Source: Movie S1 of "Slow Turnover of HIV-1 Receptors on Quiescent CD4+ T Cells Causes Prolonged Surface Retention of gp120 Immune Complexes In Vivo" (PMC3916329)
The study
The authors study how long the HIV-1 envelope protein gp120 and antibodies bound to it stay on the surface of human quiescent CD4+ T cells (qCD4s), and whether coated cells interact with immune effector cells such as macrophages and NK cells.

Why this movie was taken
It is one of two live recordings of macrophages cultured with qCD4s. Here the qCD4s, purified from healthy donor blood, were coated with gp120 alone, without the HIV-1 patient serum (a source of anti-envelope antibodies) used for the companion movie. Macrophages from the same donor are labelled with Orange-CMTMR (red) and qCD4s with CFSE (green); both are whole-cell dyes, not reporters of gp120 or cell death. Single panel: two-colour confocal fluorescence over a grey transmitted-light (DIC) image, 40x objective. One frame every 30 s; the printed clock runs from 0.0 to 107.5 min. No scale bar is given. The gp120 strain is not stated for this movie (probably IIIB).

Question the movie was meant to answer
How do macrophages and gp120-coated qCD4s behave towards each other over time when no patient serum has been added?

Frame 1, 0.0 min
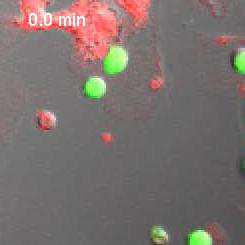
Macrophages and resting CD4+ T cells from one donor share this dish, so foreign-tissue mismatch should not drive their encounters. Macrophages crawl and probe with thin, actin-driven lamellae, and engulf targets when their receptors find enough "eat me" signal, such as IgG read by Fc receptors or phosphatidylserine on dying cells. Healthy lymphocytes normally resist this, partly through CD47. Here gp120 sits on the T cells, docked mainly to CD4, but without patient serum there should be little anti-envelope IgG for Fc receptors to grip. The movie therefore asks what contact, if any, follows from gp120 coating alone.

At the start, the macrophages are adherent and spread: their CMTMR-filled bodies are irregular and granular, and a fainter sheet, probably thin lamella, seems to extend past the nearby T cells. Most qCD4s are compact, round and evenly filled with CFSE, as expected of intact resting cells. One abuts a macrophage body and is slightly elongated; a second lies just beyond it. A single frame cannot separate adhesion from chance proximity, and no qCD4 is clearly inside a macrophage. One smaller, dimmer, granular CFSE-positive cell is probably damaged or dying. The small round CMTMR-positive bodies may be macrophage fragments or process tips.

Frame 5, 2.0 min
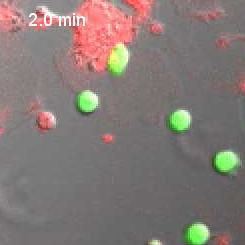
The macrophage tightens its contact with the neighbouring qCD4 by advancing on it. Its body shifts toward the T cell, whose CFSE outline narrows into an oval, and from about 1.0 min CMTMR signal overlaps its macrophage-facing side. This suggests adhesion, with macrophage cytoplasm sliding over or under the T cell. It is not proof of engulfment, since overlap in depth would look the same and much of the T cell remains free of CMTMR. gp120 docked on T-cell CD4 could in principle bridge to a macrophage coreceptor, which would be CXCR4 rather than CCR5 if the strain is IIIB, a CXCR4-using virus (PMC4331524); ordinary adhesion molecules could do the same.

The macrophage is also remodelling: its thin lamella creeps outward on one flank, while a small CMTMR-positive knob on a thread is pulled back toward it, quickly and then more slowly. That one is therefore a retracting process tip rather than a loose fragment.

The second qCD4 moves away, still round and uncaptured. Two other round qCD4s enter the field, probably by drifting or settling, as neither shows the polarised shape of a crawling T cell.

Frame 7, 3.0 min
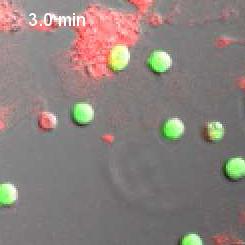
The macrophage keeps its hold on the contacted qCD4 and spreads further across it. Free T cells shift by up to about half a cell diameter, mostly in the same direction, while this one stays in place, which strengthens the case for real adhesion. CMTMR signal, earlier mostly on its macrophage-facing side, now overlaps nearly the whole cell, and a lobe of the macrophage body pushes past it. Probably actin-driven cytoplasm is sliding over or under the T cell. Early wrapping is possible, but its outer edge still borders open medium and no closed cup is visible. The T cell becomes less elongated and keeps its CFSE, so its membrane is probably intact.

The second qCD4 recedes further. New round qCD4s appear within single 30 s intervals, one beside the macrophage but not touching it, which fits drift or settling. A small granular cell carrying both dyes also arrives, perhaps a dying T cell with macrophage material attached, although movement between channel captures could mimic this.

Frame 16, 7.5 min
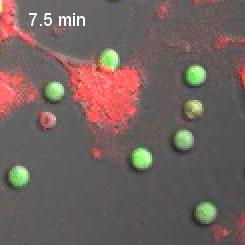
The macrophage crawls past the contacted qCD4 instead of engulfing it. Its ruffled front advances steadily, then from about 5.0 min the rear lobe withdraws beside the T cell, leaving a thin tail stretched toward a neighbouring macrophage. This probably reflects actin pushing at the front and myosin contracting a rear still anchored to the substrate or that neighbour.

The qCD4 shifts by less than its own diameter while the macrophage body moves about two. CMTMR overlap, nearly complete at 3.0 min, shrinks to its macrophage-facing edge, and the T cell rounds up. The earlier overlap was therefore mostly cytoplasm sliding over or under it; no lasting wrapping followed. The remaining contact suggests limited adhesion, now at the macrophage's trailing side.

Another qCD4 lies close to the macrophage's flank without being captured. CFSE dims in several free T cells as the background also darkens, so this is not evidence of death. The small granular cell persistently carries both dyes, making a channel-timing artefact less likely.

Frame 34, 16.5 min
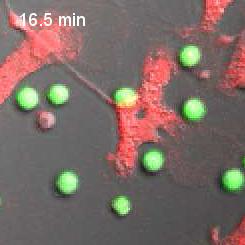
The macrophage now tows the contacted qCD4 instead of leaving it behind, so the adhesion is firmer than I suggested at 7.5 min. As the rear margin draws in, the T cell stays at the base of the lengthening tail and moves nearly two of its own diameters. Contraction probably pulls it through surface bonds; gp120 bridging or ordinary adhesion molecules could supply these. By 16.5 min it is flatter, with more CMTMR overlap on its macrophage side. Renewed spreading or early cup formation is possible, but brightening of both it and the free T cells may exaggerate the overlap, and its outer side is still free.

The macrophage changes from a compact body to a branched one. It extends a lobe first, then a second arm that joins it by 13.5 min, enclosing a small gap with no CFSE-filled cell inside. This looks like multidirectional, actin-driven probing. A neighbouring macrophage spreads toward the tail.

Other qCD4s pass along the flank uncaptured, still round. Their CFSE recovery confirms that the earlier dimming was not dye loss.

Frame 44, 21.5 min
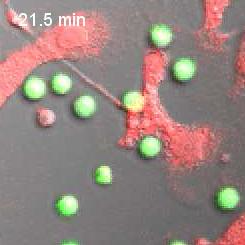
The macrophage is repolarising. It pours cytoplasm into the second arm, which becomes a broad, ruffled front, mostly after 20.0 min, while the opposing lobe retracts and the enclosed gap closes. The arm advances into the area covered by the faint CMTMR sheet, supporting the idea that thin lamella scouts ground before the cell body follows. Probably actin assembly now dominates at this front and myosin contraction elsewhere.

The held qCD4 is still attached at the tail base. It shifts by only about half its diameter while several free T cells drift much farther. It is rounder, with CMTMR overlap confined to its macrophage-facing side, so the possible cup formation at 16.5 min has not progressed: this remains adhesion without engulfment.

A second qCD4 now sits in the notch between the retracting lobe and new front, also barely drifting. It may be adhering or simply blocked; it stays round with little overlap. Another qCD4 drifts to the tip of the first lobe, and the neighbouring macrophage advances its own lamella.

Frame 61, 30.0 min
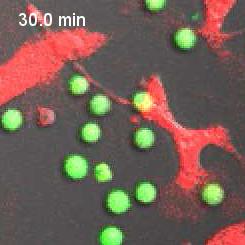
The macrophage is splitting its broad front into two competing arms, while its old first lobe shortens steadily. From about 26.0 min an arc opens between the arms, probably where membrane recedes between two surviving zones of actin assembly. The tail thins and bows by 30.0 min, suggesting it is losing tension.

The held qCD4 stays at the tail base, creeping less than half its diameter with the body. It remains round and CFSE-filled, with CMTMR overlap only on its macrophage-facing side: thirty minutes of contact without engulfment. Stronger display contrast from 27.5 min makes that overlap look more intense.

The second qCD4 stays put as the body narrows, and a clear gap separates them by 30.0 min. It was therefore blocked or only weakly attached, so gp120 coating does not guarantee firm capture. Another qCD4 lingers beside the lower arm, over faint lamella, possibly starting contact.

A small, notched CFSE-positive cell barely moves as others drift past. It is probably damaged and stuck to the substrate, and no macrophage reaches it.

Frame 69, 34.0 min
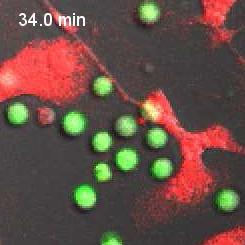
The macrophage resolves the competition between its two arms in favour of the lower one. That arm widens and advances, mostly after 32.5 min, and its faint lamella now fans out toward the side holding most of the qCD4s. The old first lobe keeps shortening, so actin assembly is probably concentrating at the lower front.

The tail straightens, so I was wrong that it was losing tension for good. As the neighbouring macrophage withdraws its pointed tip and spreads a broad, frayed margin, the thread can be followed past it. Its anchor therefore probably lies farther away than I thought.

The held qCD4 moves about half its diameter with the body. CMTMR overlap covers somewhat more of it, but an outer rim stays free and no cup closes.

The qCD4 beside the lower arm drifts away, so no capture began there. Other qCD4s drift together, up to about two diameters, while the notched cell stays fixed, supporting attachment to the substrate. One qCD4 dims while staying round, probably by leaving focus.

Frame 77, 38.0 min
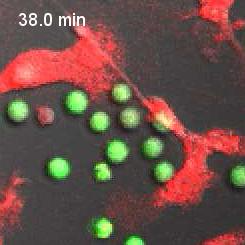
The neighbouring macrophage polarises toward the first macrophage's tail. Its frayed margin becomes a broad front that reaches the thread and spreads across it from about 36.0 min, while its body narrows behind, consistent with actin-driven protrusion and rear contraction. One round qCD4 between this front and the tail shifts with the advance, perhaps pushed, but is not enclosed. A small round body that carries CMTMR but no detectable CFSE has stayed fixed since the start and remains as the macrophage's margin withdraws from it. It is therefore probably macrophage-derived material rather than a damaged T cell, and says nothing about T cell uptake.

The held qCD4 moves nearly one diameter along the first macrophage, whose cytoplasm now also lies behind it. This could be partial wrapping or sliding, but a CFSE-filled edge remains free, so engulfment is not shown.

The lower arm advances, sweeping its lamella onward and closing the gap to another qCD4. The upper arm persists and becomes blunter, so I was premature in calling the competition resolved. Most free qCD4s remain round as they drift.

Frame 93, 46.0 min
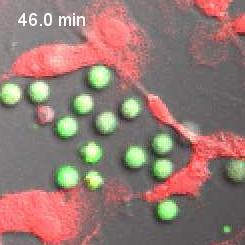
The qCD4 that the first macrophage has held since the start abruptly loses most of its CFSE signal. It stays bright beside the tail through 42.0 min, but by 43.5 min only a pale, refractile body is visible, now on the opposite side of the narrowed process. Membrane rupture with leakage of dye-labelled protein could do this, but rising out of focus as it slid over the process could look similar. No CFSE-filled body appears inside the macrophage, so the loss does not show engulfment.

Most nearby free qCD4s keep their CFSE, so this is not general bleaching. One that has drifted to the far side of the lower arm, never held, also begins to fade: relative to its neighbours it drops by nearly a third between 42.5 and 46.5 min while staying round. Dimming therefore need not follow macrophage capture, and nothing here ties it to gp120.

The macrophage thins its tail swelling into a spindle and draws its lower arm to a point, while its lamella shrinks to a small patch. The neighbour pulls its rear forward as its fan spreads along the thread.

Another macrophage advances a broad front, yet qCD4s pass its edge uncaptured. The notched cell shifts after others crowd it, so it is less firmly stuck than I thought.

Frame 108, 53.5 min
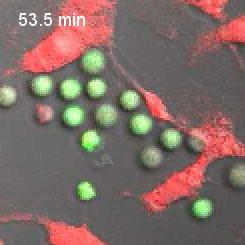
The first macrophage still holds the qCD4 that lost its CFSE, so dye loss did not release it or lead to visible uptake. The pale cell stays on the process through 52.0 min. By 53.5 min what is almost certainly the same cell lies on the opposite side, probably because the process slid over or under it. It is round and faintly CFSE-positive, so "remnant" was too strong: it could be a leaky but still cohesive cell, or one out of focus. Macrophage cytoplasm ruffles beside it and overlaps one edge, without a closed cup.

Another qCD4, which brushed the lower arm without being captured, dims from about 50.0 min while staying round. Dimming therefore does not require prolonged macrophage holding, and focus remains a possible cause.

The neighbour pulls its fan off the tail and gathers it into its body, baring the thread. The macrophage with the broad front also withdraws, leaving the notched cell behind, so even this probably damaged target is not engulfed.

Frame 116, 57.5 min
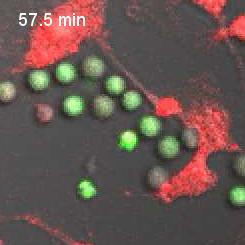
Several qCD4s are losing CFSE without being held, which points to T cell damage that does not depend on macrophage capture. The qCD4 near the neighbouring macrophage dims steadily from about 54.0 min, and a faint CFSE patch appears just outside it by 55.0 min and persists. Another free qCD4 beyond it also pales while nearby cells stay bright. The patch could be escaped cytoplasm or a detached bleb, so it favours membrane leakage over the focus change I kept open, without excluding it. The trigger is unknown; gp120, culture stress and light damage are all possible.

The first macrophage shortens its lower arm into a thick stub and spreads its upper lobe into a broad, rounded lamella. Its tail swelling contracts from a spindle into a bulb nearer the body, probably as cortical tension gathers cytoplasm. The held, nearly CFSE-free qCD4 becomes oval against its edge, but no cup closes. The pale qCD4 that dimmed earlier now touches the retracting arm, a renewed contact without visible uptake.

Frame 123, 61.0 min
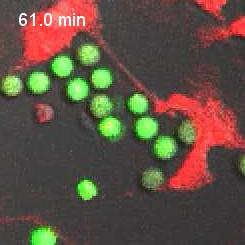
The first macrophage draws its scattered cytoplasm back together. The bulb on its tail elongates and, by 60.5 min, forms a broad arch joined to the body, probably as contraction drives cytoplasm out of the bulb. Its lower arm shortens away from the pale qCD4 it had touched, so that contact ends without uptake. The held qCD4 stays against the body edge with no closed cup.

All the pale qCD4s remain round and show clear CFSE again at 60.5 min, although they are still dimmer than their neighbours. Because both dyes brighten across the whole field within one 30 s step, this is an imaging or focus change rather than cell recovery. It does show that "nearly CFSE-free" was an overstatement, and that I leaned too far toward membrane leakage: partial dye loss or a different focal height fits as well.

Free qCD4s gather loosely beside the tail, probably by drift, and none is captured. The notched cell remains fixed and untouched.

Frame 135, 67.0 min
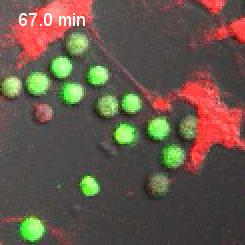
The first macrophage is pulling its cytoplasm into its main body but leaving part of its tail behind. The arch thins from about 63.0 min and is nearly gone by 66.0 min, leaving a small bulb that barely moves while the thread beyond stays straight. Contraction has probably emptied the arch against a tail that is still anchored, so I overstated the merging at 61.0 min. A faint strand may still join bulb and body, so tail detachment is not shown. The lower arm also shrinks to a narrow stub, while the upper lobe pushes out a frayed lamella, probably by actin assembly.

The held qCD4 stays against the body, its contact edge flattened under CMTMR, but most of it is free: adhesion persists without visible engulfment. Near the shrinking arm, a free qCD4 becomes dimmer and grainier, with damage or a focus change both possible. The other pale qCD4s remain round and cohesive.

The neighbouring macrophage narrows its front, and a pale qCD4 comes to rest at its margin without being enclosed.

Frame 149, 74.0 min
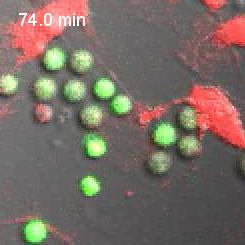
The first macrophage pulls its body into a compact wedge. Its upper lamella withdraws and its lower arm shrinks to wisps, but the tail bulb becomes active: the strand to the body thickens from about 70.5 min, and a faint CMTMR sheet fans out from the bulb among the qCD4s. The bulb was therefore not being left behind, as I suggested at 67.0 min. Actin-driven spreading has probably resumed there.

More qCD4s lose CFSE. One abutting the lower arm is bright at 70.5 min and pale by 71.5 min, without moving. Two in the loose group also pale, with no clear macrophage contact, so contact may coincide with dye loss but is not required. These persistent losses beside bright neighbours, with cell size and outline kept, favour sudden membrane leakage over focus change again; the cause remains unknown.

The long-held qCD4 is more exposed as the body narrows, but stays at its edge. No pale qCD4 is visibly engulfed.

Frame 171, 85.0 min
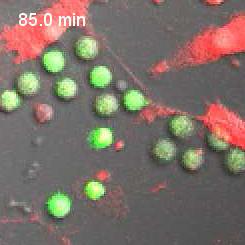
The first macrophage pinches off part of its tail bulb as its body pulls the other way. The bulb divides into two lobes by 76.0 min. The outer lobe moves away from about 79.5 min, still trailing a thin strand at 82.5 min, and by 83.5 min has broken into two small CMTMR-positive pieces, which end beside two CFSE-bright qCD4s. A faint sheet travels ahead of them, so this may be a fragment crawling on its own lamella, although passive drag is possible and a strand too thin to see may persist.

Another macrophage extends a knobbed process toward the tail and covers a qCD4. The CFSE-positive edge of a T cell shows at its flank from about 80.0 to 81.5 min; from 82.0 min a round body of T cell size, almost certainly that cell, lies wholly within the CMTMR outline with hardly any CFSE. It could be engulfed, or lie above or beneath the macrophage.

The long-held qCD4 is towed more than one diameter with the retreating body. CMTMR covers its near side, but its outer side stays free, so engulfment is still not shown.

The bright qCD4 below the tail loses most of its CFSE between about 77.5 and 81.5 min while keeping its outline. This slower fading suggests gradual leakage or a focus change, so "sudden" does not fit every cell. A pale neighbour keeps a CMTMR spot, perhaps adhering macrophage membrane.

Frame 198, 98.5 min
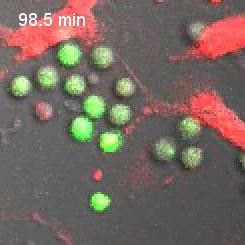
The macrophage that covered a qCD4 uncovers it again. The round body lies fully under CMTMR until about 88.0 min, then emerges at the margin and is mostly clear by 95.5 min. Its CFSE, under a tenth of a bright neighbour's while covered, returns to about a quarter. The T cell therefore lay above or beneath the macrophage rather than inside it, and focus or overlay can hide CFSE without dye loss. The macrophage retracts its knobbed process while the T cell stays at its margin.

One more qCD4 loses most of its CFSE, with a clue to how. The bright cell touching the tail has a small CFSE patch at its tail-facing edge by 87.0 min, still there at 89.5 min; by 92.0 min the cell is pale and slightly smaller, but cohesive. This favours membrane leakage or shedding of a bleb. Tail contact could contribute, but the bright qCD4 with a CMTMR-positive piece against it keeps its dye, so contact alone is not sufficient.

That piece is drawn toward the tail node with a beaded strand, so a thin link to the tail probably persisted or re-formed. The other piece parts from its qCD4 from about 94.0 min without capturing it.

The first macrophage re-extends its front along the tail with a faint new lamella, probably by actin assembly. The long-held qCD4 shifts over one diameter beside the body to the field edge, with no visible engulfment.

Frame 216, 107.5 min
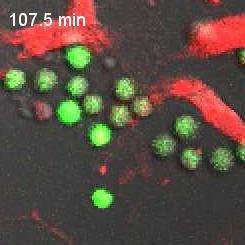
The macrophage that uncovered a pale qCD4 now slides across the same cell again. The T cell is largely exposed through 104.5 min, with CFSE at its strongest near 101.5 min; from about 106.0 min CMTMR covers it, its CFSE drops and only a pale patch shows within the macrophage's edge. Because this cell has already been fully covered once and then exposed, sliding over or under it is the likelier reading. Uptake cannot be excluded, as the recording ends before it can reappear.

Another free qCD4 loses most of its CFSE between 98.5 and 100.0 min and looks slightly smaller, without clear macrophage contact and beside a neighbour that stays bright. A bright qCD4 that comes to rest against the uppermost macrophage keeps its dye, so contact again seems neither necessary nor sufficient.

The first macrophage pushes its front forward and gathers its tail node, while the straight thread fades from view, perhaps released. Its front meets two pale qCD4s late on, without enclosing them. Overall, macrophages probe, hold and tow these gp120-coated cells, but engulfment is not established.

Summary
Macrophages use actin-driven lamellae to probe neighbours and myosin contraction to pull in their rears; other work shows they engulf targets when receptors such as Fc receptors find enough signal. Here they mostly probed, held and released gp120-coated qCD4s. One macrophage slid over a qCD4 by 3.0 min, partly uncovered it by 7.5 min, then towed it until about 98.5 min, probably through surface adhesion. It meanwhile branched, repolarised (16.5 to 38.0 min) and pinched off part of its tail (79.5 to 83.5 min), though a thin link may have persisted. Another macrophage fully covered a qCD4 from 82.0 min, exposed it again by 95.5 min, and covered it once more at the end. Other qCD4s touched macrophages and drifted away.

From about 42 min, individual qCD4s lost most of their CFSE signal while staying round beside bright neighbours. Some were held, others were free. Membrane leakage is likely for some, but the covered cell's CFSE returned when it was exposed, so focus and overlay contribute too. By 107.5 min most visible qCD4s were pale, yet still cohesive.

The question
Without added patient serum, macrophages contact these qCD4s repeatedly, and adhesion can last over 90 min, but contact rarely progresses. Overlap receded after 3.0 and 16.5 min, and even complete coverage reversed between 88.0 and 95.5 min. The final covering, of that same cell, is therefore more likely sliding than uptake. The qCD4s show no clear active response: free cells mostly drift, and dye loss occurs with or without contact. Engulfment is uncommon or absent in this field.

The companion movie with patient serum looks different: from about 32 min round T cell-sized bodies appear within one macrophage's outline, at least four are there by 84.5 min, and several remain at 124.5 min, while many more T cells ring the macrophages. That fits antibody-driven, Fc receptor-mediated capture, although it is one field per condition. Without uncoated cells in view, I cannot credit gp120 with the adhesion or dye loss seen here.

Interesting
1. Individual qCD4s lose CFSE at different times, often within minutes, while keeping their outline. This could be membrane permeabilisation from gp120, culture stress or light. I am fairly confident that the signal falls, not of its cause. Uncoated and low-light controls, z-stacks, annexin V and a membrane-impermeant DNA dye would separate these. The notched cell that I called damaged stays bright, so its shape was weak evidence of damage.

2. Macrophages tow one qCD4 and repeatedly cover another without lasting enclosure, suggesting that holding and engulfing are separable. Towing is clear; the bonds are unknown. Blocking integrins, CD4 or the coreceptor (CXCR4 if the gp120 is IIIB), with and without gp120, would test them.

3. CMTMR-positive pieces from a tail end beside qCD4s, and some pale cells carry CMTMR spots (85.0 and 107.5 min). In other cultures macrophages deposit membrane patches on resting CD4+ T cells through thin protrusions, a transfer that needs contact and is enhanced by antibodies (PMC11031382). The same may happen here without serum, or these may be adhesive debris. Confidence is low to moderate; membrane-specific dyes, high-resolution z-stacks and flow cytometry for macrophage proteins on recovered qCD4s could test this.

